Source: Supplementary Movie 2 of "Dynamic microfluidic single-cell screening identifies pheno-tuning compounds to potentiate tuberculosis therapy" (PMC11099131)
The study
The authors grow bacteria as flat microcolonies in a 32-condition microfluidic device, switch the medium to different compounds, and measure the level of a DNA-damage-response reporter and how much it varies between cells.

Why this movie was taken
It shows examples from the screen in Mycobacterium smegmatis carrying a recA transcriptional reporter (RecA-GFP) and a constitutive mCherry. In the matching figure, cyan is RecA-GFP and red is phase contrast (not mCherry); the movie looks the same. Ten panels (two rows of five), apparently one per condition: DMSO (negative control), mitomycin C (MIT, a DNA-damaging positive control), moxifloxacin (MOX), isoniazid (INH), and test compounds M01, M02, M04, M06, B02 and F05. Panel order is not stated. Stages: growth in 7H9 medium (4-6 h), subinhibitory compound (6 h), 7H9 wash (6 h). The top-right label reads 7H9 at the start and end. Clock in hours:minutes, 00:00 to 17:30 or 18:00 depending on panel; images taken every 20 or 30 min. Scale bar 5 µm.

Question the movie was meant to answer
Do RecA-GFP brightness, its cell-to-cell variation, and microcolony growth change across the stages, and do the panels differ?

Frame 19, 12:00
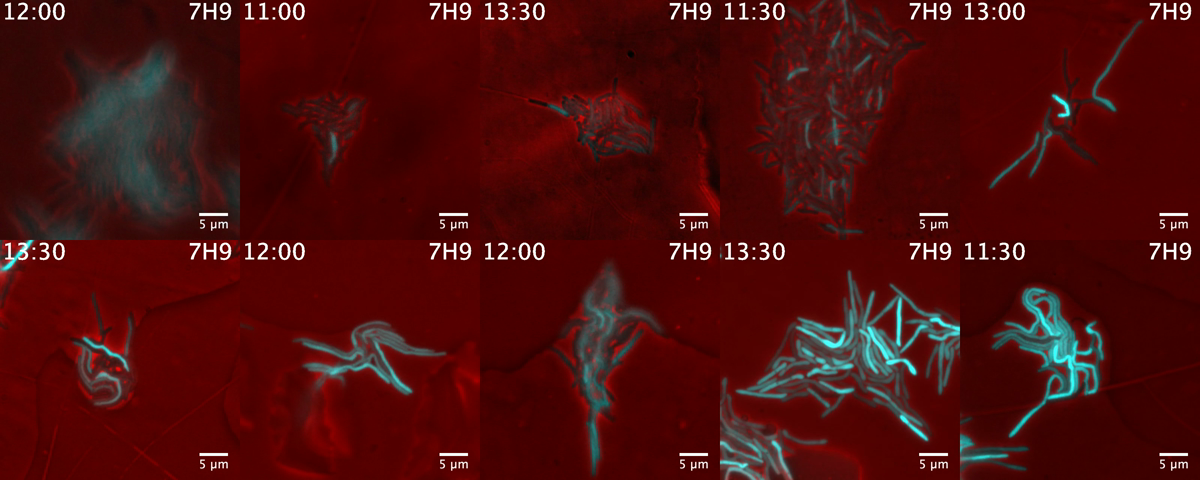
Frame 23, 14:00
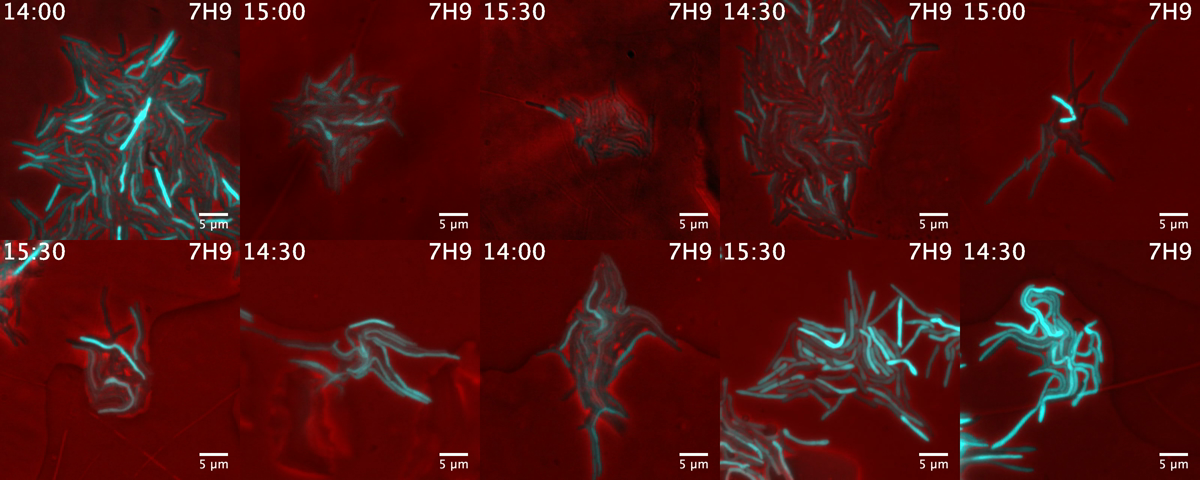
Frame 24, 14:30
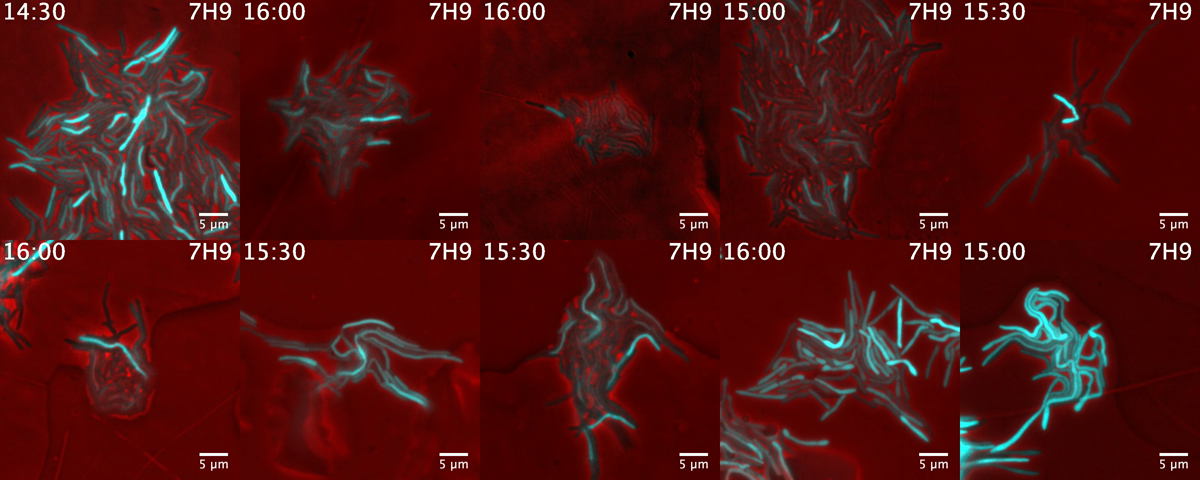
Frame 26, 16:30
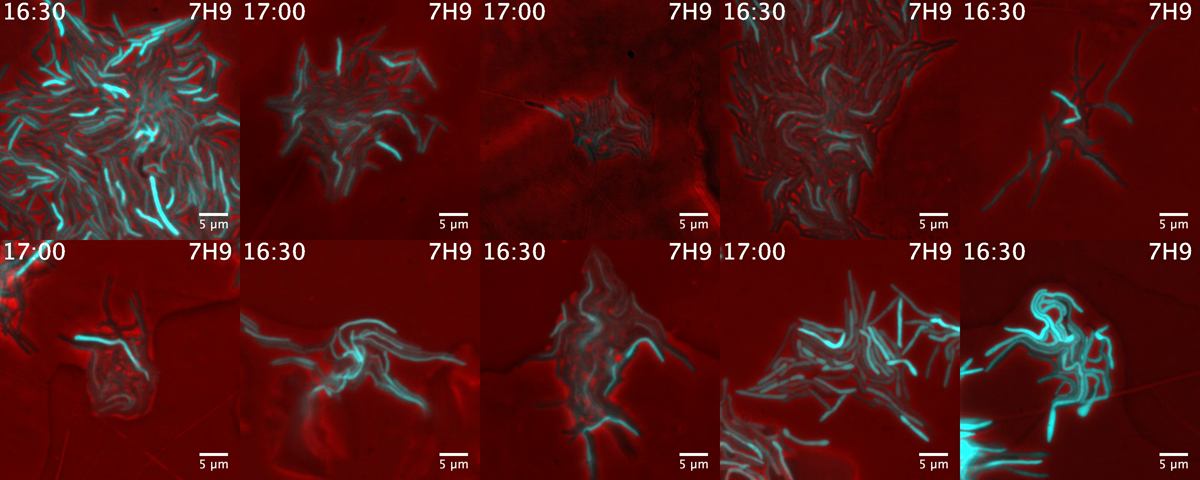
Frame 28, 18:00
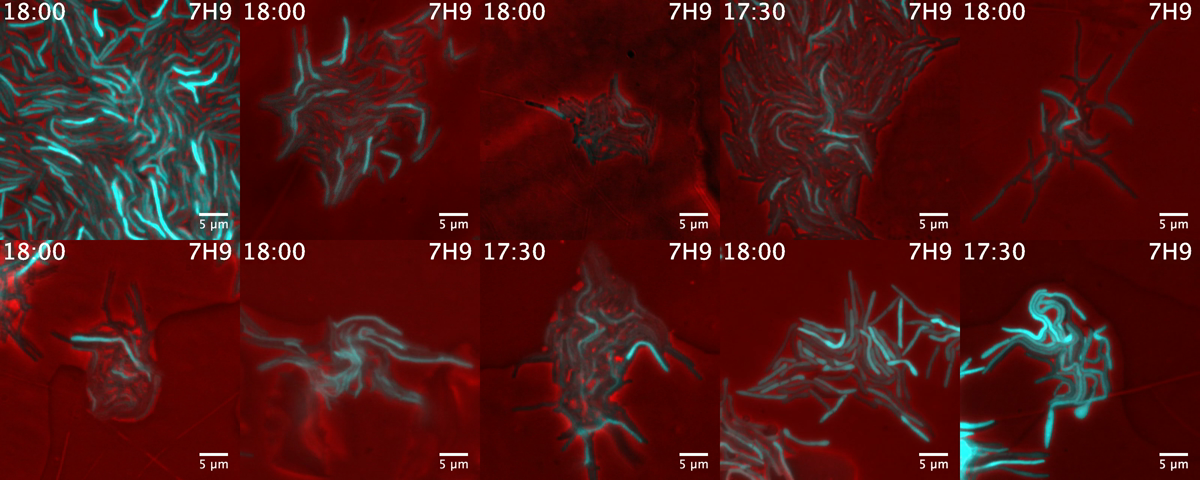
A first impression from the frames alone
A dark, apparently inert cell sits against the pole of the cell with the longest damage response in the drug-free colony. Seen: from 12:30 a kinked, phase-dark cell with almost no RecA-GFP persists in the centre to 18:00. It changes shape little while neighbours multiply around it. From about 13:30 the very bright rod that lengthens without visible division lies close to one side of it and stays there. The notes missed this cell. Established: mycobacterial daughters stay touching after division and can differ physiologically, and blocked chromosome segregation can give a DNA-poor or dead daughter beside a damaged sibling. Inference: the pair may be sisters from one failed division, one dead or without DNA, the other with broken DNA and a lasting recA response. Alternatives: an unrelated dead cell trapped there by growth, or a dead cell whose released contents stress its neighbour. The defocused 12:00 frame hides how the dark cell arose.

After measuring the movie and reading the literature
Dark, non-growing cell beside a damaged filament
In one drug-free colony, one cell loses its reporter glow and stays put while its neighbours multiply, and a long, brightly damage-signalling cell later comes to touch it, but cells in this colony are so often near a bright cell that the pairing may be chance.

Tests of the causal claim come first. It needs an unbroken lineage, a DNA or viability signal, and many colonies; this file offers one colony, one dark cell, no displayed mCherry and a defocused two-hour gap. The one available test, proximity, went against it: 15-20 % of random colony sites are as near to a pixel as bright as the late rod, and 36-74 % as near to one as bright as the dark cell's early neighbour.

The dark cell itself is real. From 12:30 to 18:00 a kinked, phase-dark cell with almost no RecA-GFP is visible in 9 of 9 frames. Its green is at about the lowest 1 % of nearby cell pixels and similar to the gaps between cells. In the 4 cleanly segmented frames its length stays 23-27 pixels while the colony multiplies. It is not a gap, because gaps are phase-bright.

Two details change. First, a dark stub at the same place can be followed by eye from about 08:00, so the cell probably did not arise in the hidden interval. It sat against a short kinked cell that doubled its RecA-GFP between 07:00 and 07:30 while the stub faded; colony brightness did not shift. The early stub is only modestly dark: an automatic scan ranked it 4th to 7th and missed or misranked it in frames 20-23, but ranked it first in frames 25-27. Second, the long bright rod reached it gradually, from 2.1 um at 13:00 to about 0.5 um by 15:30, with a dim hook-shaped cell between them at first.

GFP loss without growth suggests leakage or degradation, hence death or arrest, but that is inference: dim cells in M04 keep growing. A dim rod at the site before 07:30 could have divided into the stub and the bright cell, making the long rod at most a niece. A second strand at the same pole leaves this open. Released contents stressing neighbours gains no support, since the surrounding ring is no brighter than chance.

The source paper reports spontaneous RecA pulses. Fig. 1c and Supplementary Figs 1 and 3 show nothing about dark companions. The nearest opened paper, in E. coli, already proposes that the daughter inheriting an unrepaired gap dies while its sister survives. What remains new is one unproven imaged candidate. The ordinary reading, an inert cell among common pulsing cells, is favoured; raw frames with mCherry across the 138 DMSO colonies of Fig. 1h would decide.

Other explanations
1. Incidental contact (favoured, about 60 %): an inert cell with bright cells near it by chance. For: random-site fractions 0.15-0.20 and 0.36-0.74; the rod's gap closes gradually, and a hook cell lay between at first. Against: adjacency to K persists from first appearance. 
2. Failed segregation or inherited damage in a sister pair (about 12-15 %). For: K brightens as the stub dims. Against: a check shows no excess; K dims again by 10:30 like an ordinary pulse; parentage ambiguous; no DNA marker. 
3. Contents of a dead cell stress neighbours (about 5 %). For: by eye, other touching cells brighten at 14:30 and 16:30-17:00. Against: ring brightness is not above random (0.17-0.40 at 14:00-17:00; 0.94-0.98 at 12:30-13:30). 
4. Live but slow, RecA-low cell (about 20 %, overlaps 1). For: very dim cells in M04 (green about 9-25) grow by eye. Against: no lengthening in the clean frames. 
5. Gap, focus or display artefact (under 5 %). Against: phase-dark, same kinked shape in many in-focus frames.

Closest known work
Nearest opened: PMC4699847 (by keyword), E. coli: cells divide with an unrepaired gap, the daughter inheriting it dies, the sister survives. Same: unequal daughter fates after one damage event. Differs: engineered lesion, genetics, no imaging of a bright sister. New here would be only one imaged M. smegmatis candidate, whose lineage is unproven. 
PMC11099131 (source, by keyword): spontaneous RecA pulses; nothing found on a dark companion. 
PMC8072944 (by keyword), Salmonella: SOS-off dead cells beside SOS-on live cells by flow cytometry under induced damage; no lineage. 
PMC6007833, PMC6761567 (by keyword): M. smegmatis segregation and replication-inhibitor imaging; no such pair in the passages returned. 
PMC2994835 (abstract only): heterogeneous SOS expression in E. coli. 
Source reference 22, on RecA variation in single mycobacteria, is the likeliest place for lineage data but was not found in the searchable set: untested.

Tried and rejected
Segmentation of the dark cell in all frames: leaks or breaks outside frames 20, 25, 26, 27. Colony-wide dark-object search: found it in frames 18, 22-25 and 27, missed 20, 21, 26, and picked edge or void objects. Second dark-spot scan: top-ranked only in frames 25-27. Hence no rate of dark cells is claimed. Random-site tests for bright neighbours, late and early: no excess; one cell, overlapping frames and saturation at 255 make them low-powered. M04 filament tracking was erratic; only its low green is used. Literature searches gave no imaged mycobacterial dead-sister case.

